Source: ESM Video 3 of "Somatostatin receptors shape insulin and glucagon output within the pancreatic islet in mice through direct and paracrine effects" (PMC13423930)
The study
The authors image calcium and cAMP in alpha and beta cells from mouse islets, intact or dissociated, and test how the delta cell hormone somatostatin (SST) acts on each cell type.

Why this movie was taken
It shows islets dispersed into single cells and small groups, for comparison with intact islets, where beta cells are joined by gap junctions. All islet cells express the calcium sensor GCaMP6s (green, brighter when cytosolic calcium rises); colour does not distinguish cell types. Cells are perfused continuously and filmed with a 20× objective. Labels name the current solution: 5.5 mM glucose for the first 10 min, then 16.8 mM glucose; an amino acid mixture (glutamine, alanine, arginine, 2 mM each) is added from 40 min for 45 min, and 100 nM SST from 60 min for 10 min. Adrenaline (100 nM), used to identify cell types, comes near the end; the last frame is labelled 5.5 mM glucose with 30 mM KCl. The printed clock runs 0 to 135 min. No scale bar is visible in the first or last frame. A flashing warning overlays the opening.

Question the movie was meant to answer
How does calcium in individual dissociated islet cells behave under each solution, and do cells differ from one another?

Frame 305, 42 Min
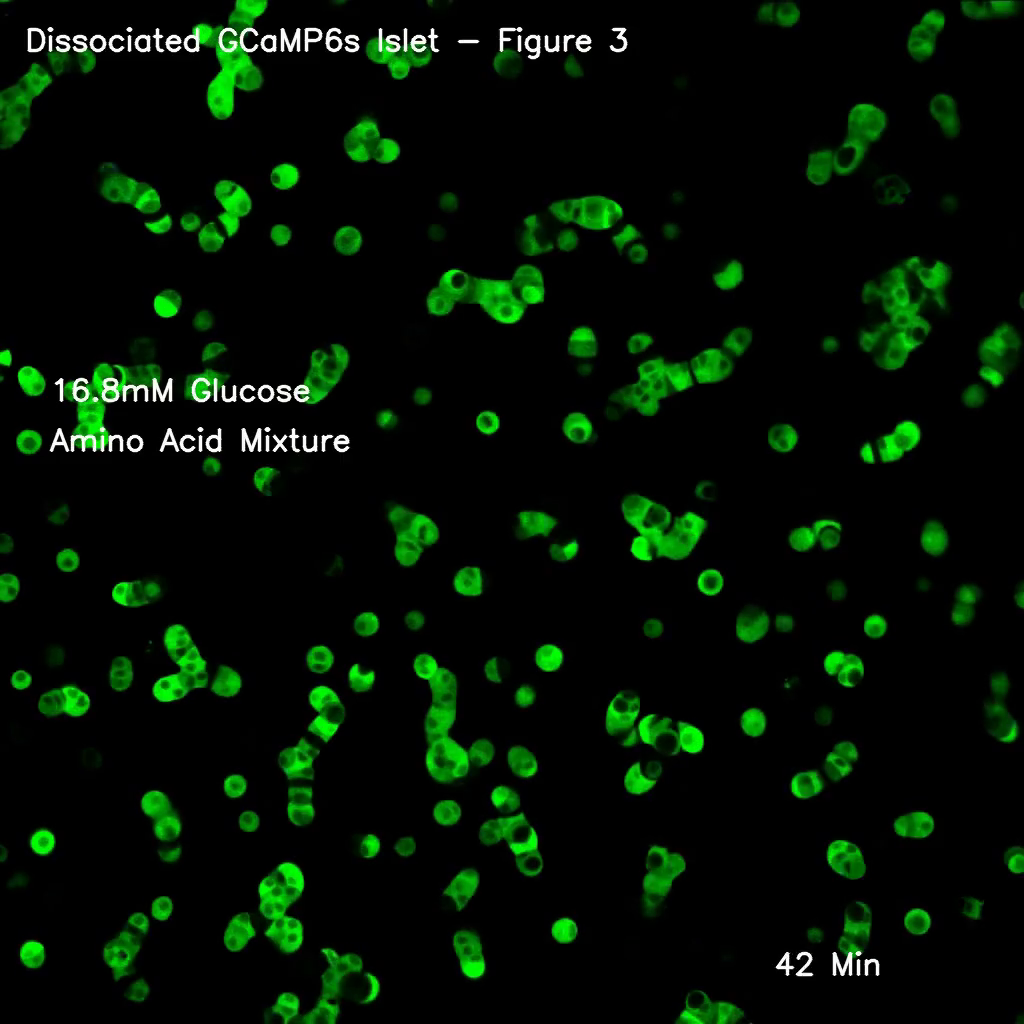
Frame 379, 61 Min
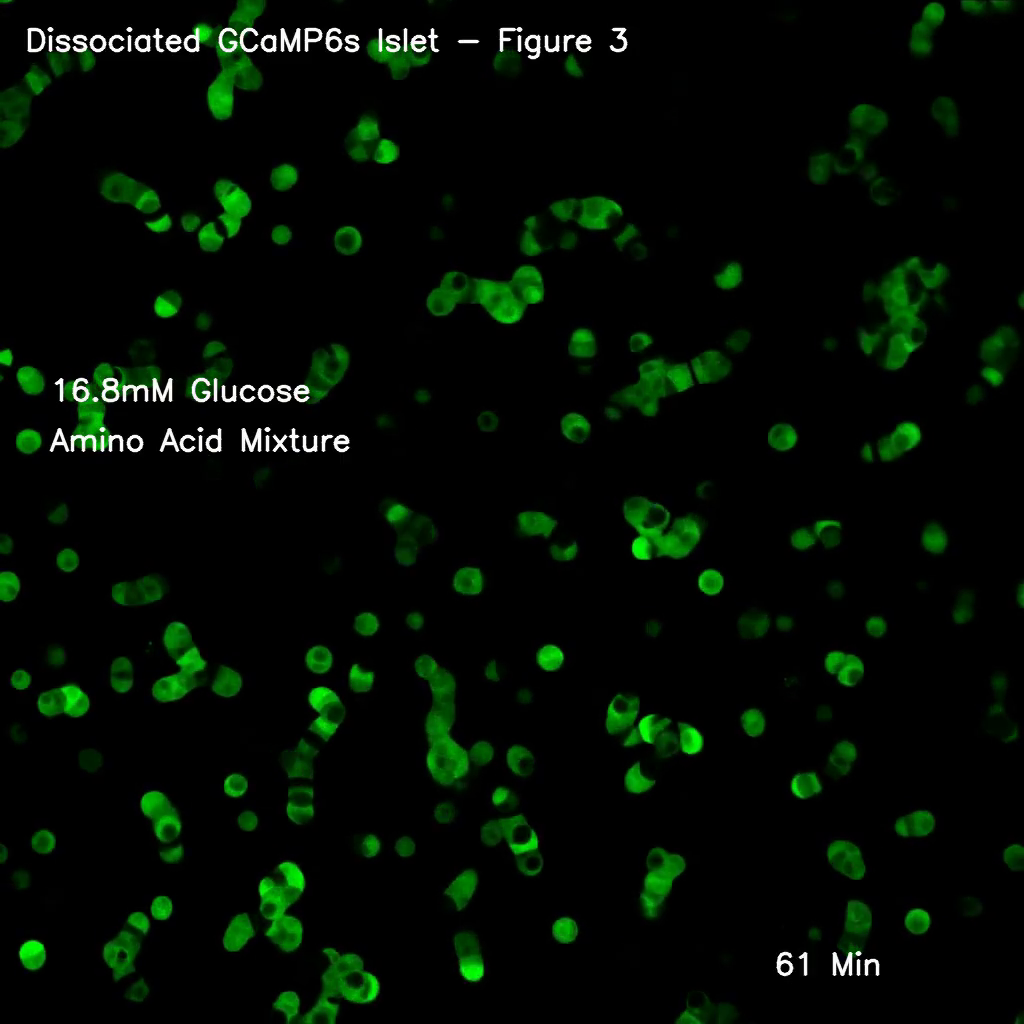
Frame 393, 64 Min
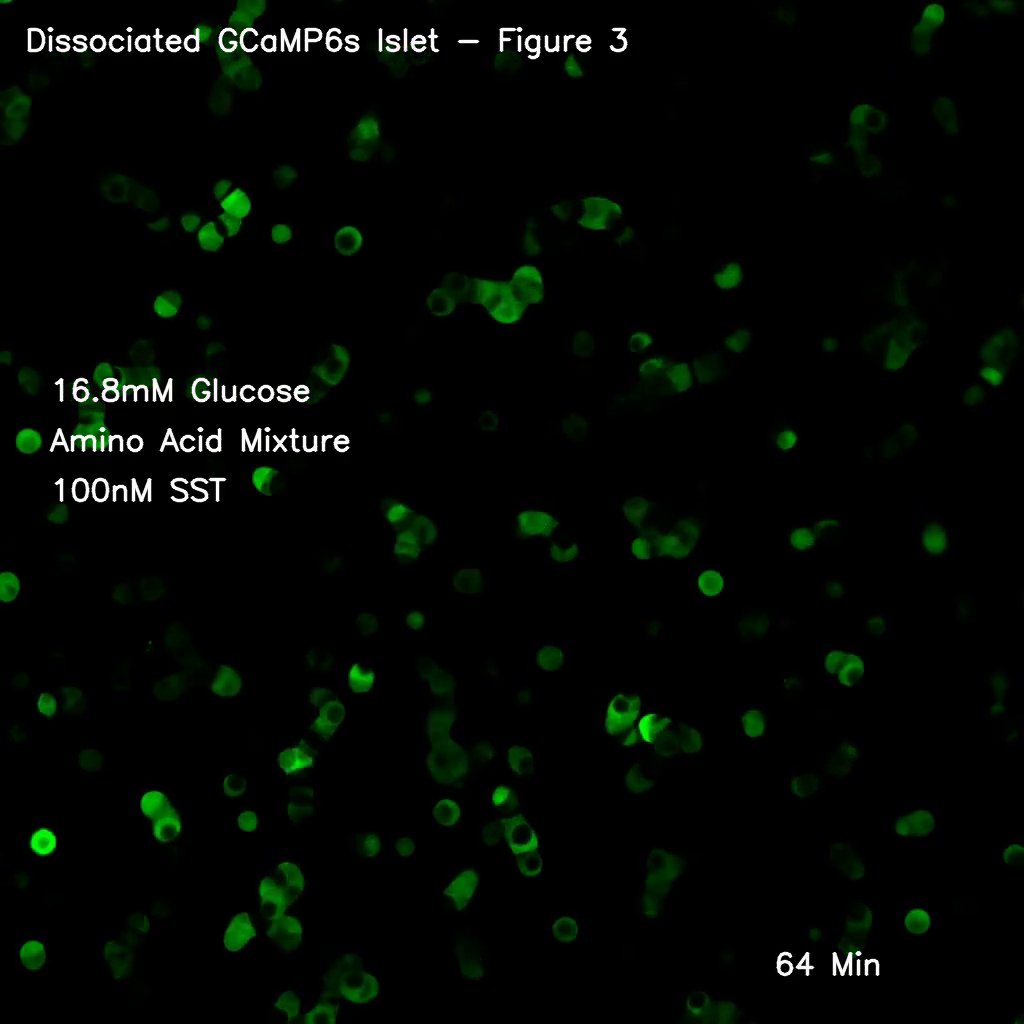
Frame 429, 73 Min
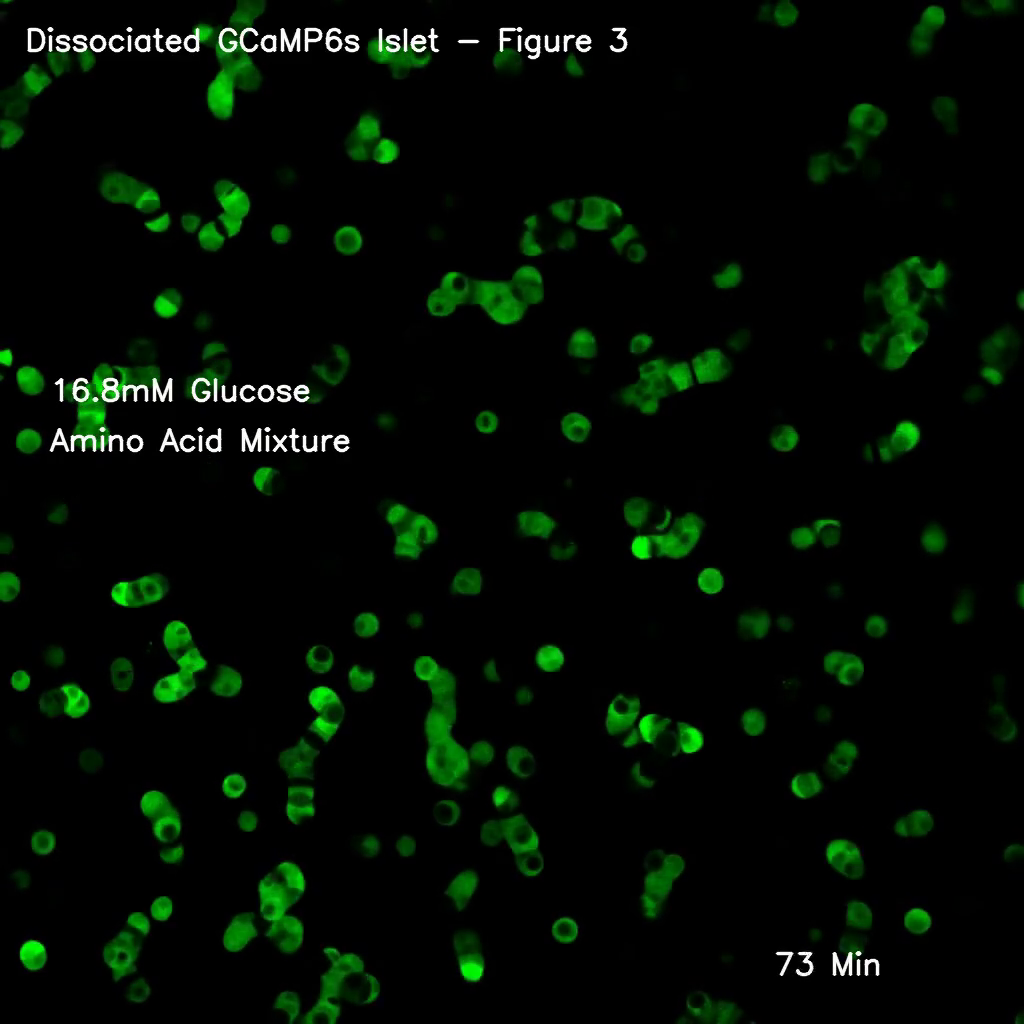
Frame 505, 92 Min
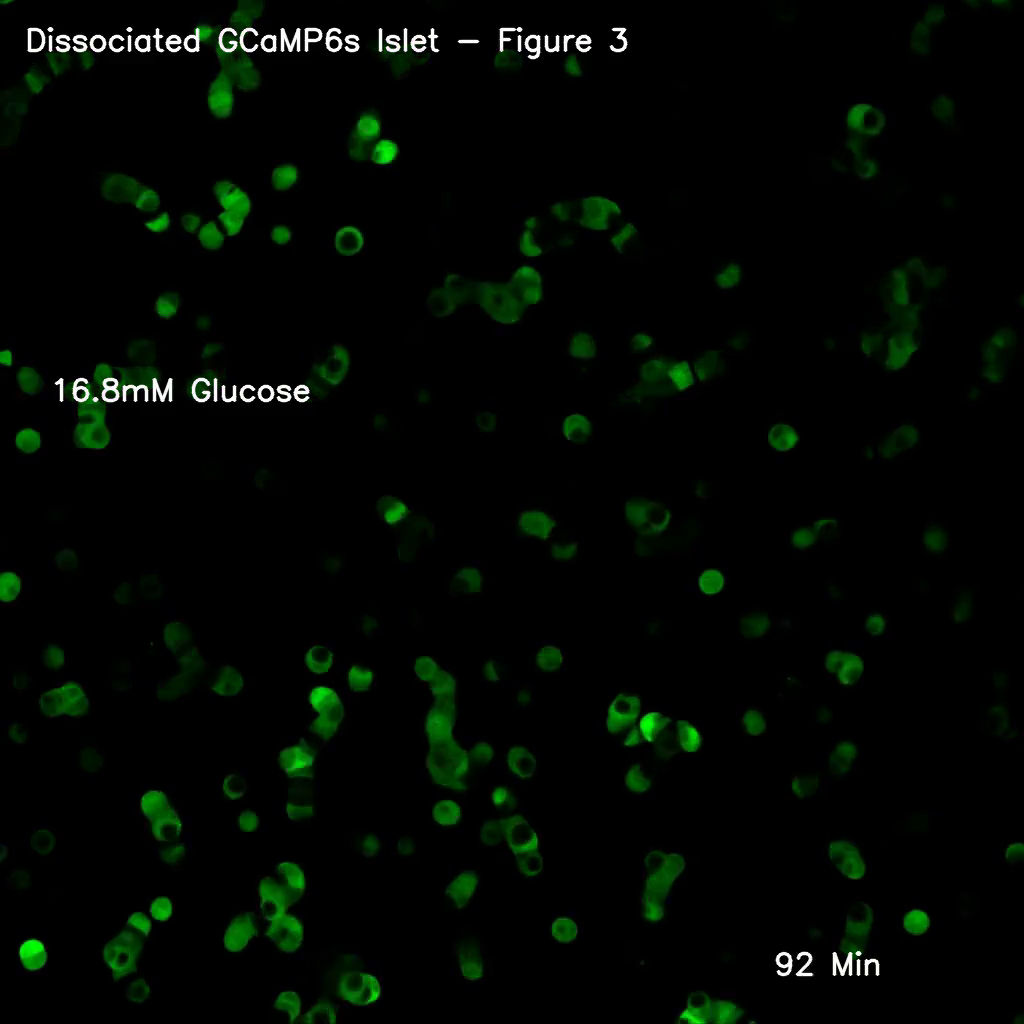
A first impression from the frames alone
A dark band between two bright caps lights under adrenaline while the caps are dark. Seen: with amino acids the oval shows two bright caps and a dark middle band. At 118 min under adrenaline a narrow bow-tie signal lies at the band's position, across the oval, while the caps are dark. At 125 min the two caps are lit again. Inference: the band may be a flattened, adrenaline-excited cell, probably an alpha cell, between two beta cells, with the gap in the bow-tie being its nucleus. This weakens the notes' suggestion that dark segments within groups mostly lack sensor. It would be a minimal beta-alpha-beta contact unit that survived dissociation.

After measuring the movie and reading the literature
Dark band is an alpha cell, stain agrees
In one small clump left over after mouse islets were taken apart, the dark stripe between two glowing cells is a third, squeezed cell that responds to adrenaline while its neighbours stay dark, and the paper's own stain of the same field puts the alpha-cell marker glucagon at that spot.

The tests that would settle this outright, a z-stack and a stain resolving each cell, are not available. What follows rests on the movie and one coarse printed stain.

Islets taken apart with trypsin leave some small groups. The first reader picked one oval, two bright caps with a dark stripe, and proposed an alpha cell between two beta cells.

The stripe is a cell of its own. At 112.4 min, when 26 patches across the field brighten together, it lights as a bar at 32 grey levels while the caps are at 0.7 and 8.8. It lights alone again in four saved frames between 117.9 and 119.9 min. The caps also fire without each other early in glucose. So there are three active compartments.

The stripe behaves like an alpha cell. With cap bleed subtracted it is near silent in early high glucose, strongly lit by amino acids, quiet under somatostatin, lit by adrenaline on and off, and lit by KCl, close to the paper's alpha average. Two things do not fit neatly: it fires with the caps at 39 and 126 min without adrenaline. The first reader's description also needs a change: in amino acids the stripe is at first as bright as the caps and only later dark.

The paper already printed the test. Figure 3k stains this same field. Of 24 adrenaline-lit cells, 20 map onto glucagon spots, against 5 or 6 for random positions, and the oval, left out of the fit, lands on one. The spots were read by eye, not blind. Insulin in the caps cannot be resolved, so their beta identity is inferred.

This does not carry over to dark stripes in general. An automatic search found 22; 4 rose with adrenaline, 3 of them in the stripe itself. The rest may be gaps, weak sensor or silent cells. The first reader's point against missing sensor therefore holds for a minority. That the bow-tie's gap is a nucleus is unproved.

The identification is ordinary: the authors use adrenaline and stain for this, and ESM Fig. 2 shows glucagon cells in dissociated groups. One side observation is not in the passages I read. The caps fire apart at first and then start together six times, the stripe being quiet in four, with a late correlation that 0 of 1326 isolated pairs reach. But close neighbours in groups often correlate as highly, the second sandwich does not show it, and contact out of plane would explain it. It is one oval, with the cause untested.

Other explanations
(1) Out-of-focus edge of, or bleed from, the caps (0.02): against, band 22-32 with caps at most 8.8; bleed does explain the faint glucose-phase and SST band signal. (2) Drifting debris (0.01): against, same footprint at 303, 585 and 607-615. (3) Band is a delta cell (0.03) or another non-alpha cell (0.02): against, glucagon at the predicted place; a delta cell remains possible for a cap (about 0.2 for at least one). (4) Only one or two cells (0.01): against, three compartments each fire alone. (5) Dark bands in groups mostly lack sensor or are gaps: refuted for the oval and two others, but 18 of 22 dark bands found did not rise above 20 under adrenaline, and several stay dark in KCl (for example x=300, y=781: 42). The finding therefore weakens this idea only for a minority. (6) The gap in the bow-tie is a nucleus: unproved; squeezing by caps, uneven focus or z shift fit as well.

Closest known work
Nearest: PMC13423930 (opened; the source). Same field, same adrenaline test, same stain, and ESM Fig. 2 already prints glucagon cells inside dissociated insulin-positive groups. What is left as new is one resolved sandwich with separate traces for its three parts. PMC5767697 (opened, passages): beta-beta and beta-delta gap-junction coupling, and cites recordings from dispersed beta-cell pairs and small clusters; no alpha-flanked pair in the passages read. PMC10478741 (opened, passages): SSTR3 on beta-cell cilia; background only. PMC5016554, PMC12544172, PMC13413645 (abstracts from search only): transcriptomes; chimeric reaggregates; a GABA model for beta-cell synchrony. PMC6983470 (dispersed beta-cell oscillations) could not be opened.

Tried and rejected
Repeated frames as cause of the recurring bow-tie: none found. Cap bleed as cause: rejected by unmixing, though the fit over-subtracts in SST (-5.2). Drug-driven change of band shape (bar, bow-tie, lens-like gap): measured, focus shift not excluded, not claimed. Dark bands as a rule being alpha cells: rejected, 4 of 22 rise with adrenaline. Cap synchrony across alpha cells as a rule: not seen in the second sandwich.

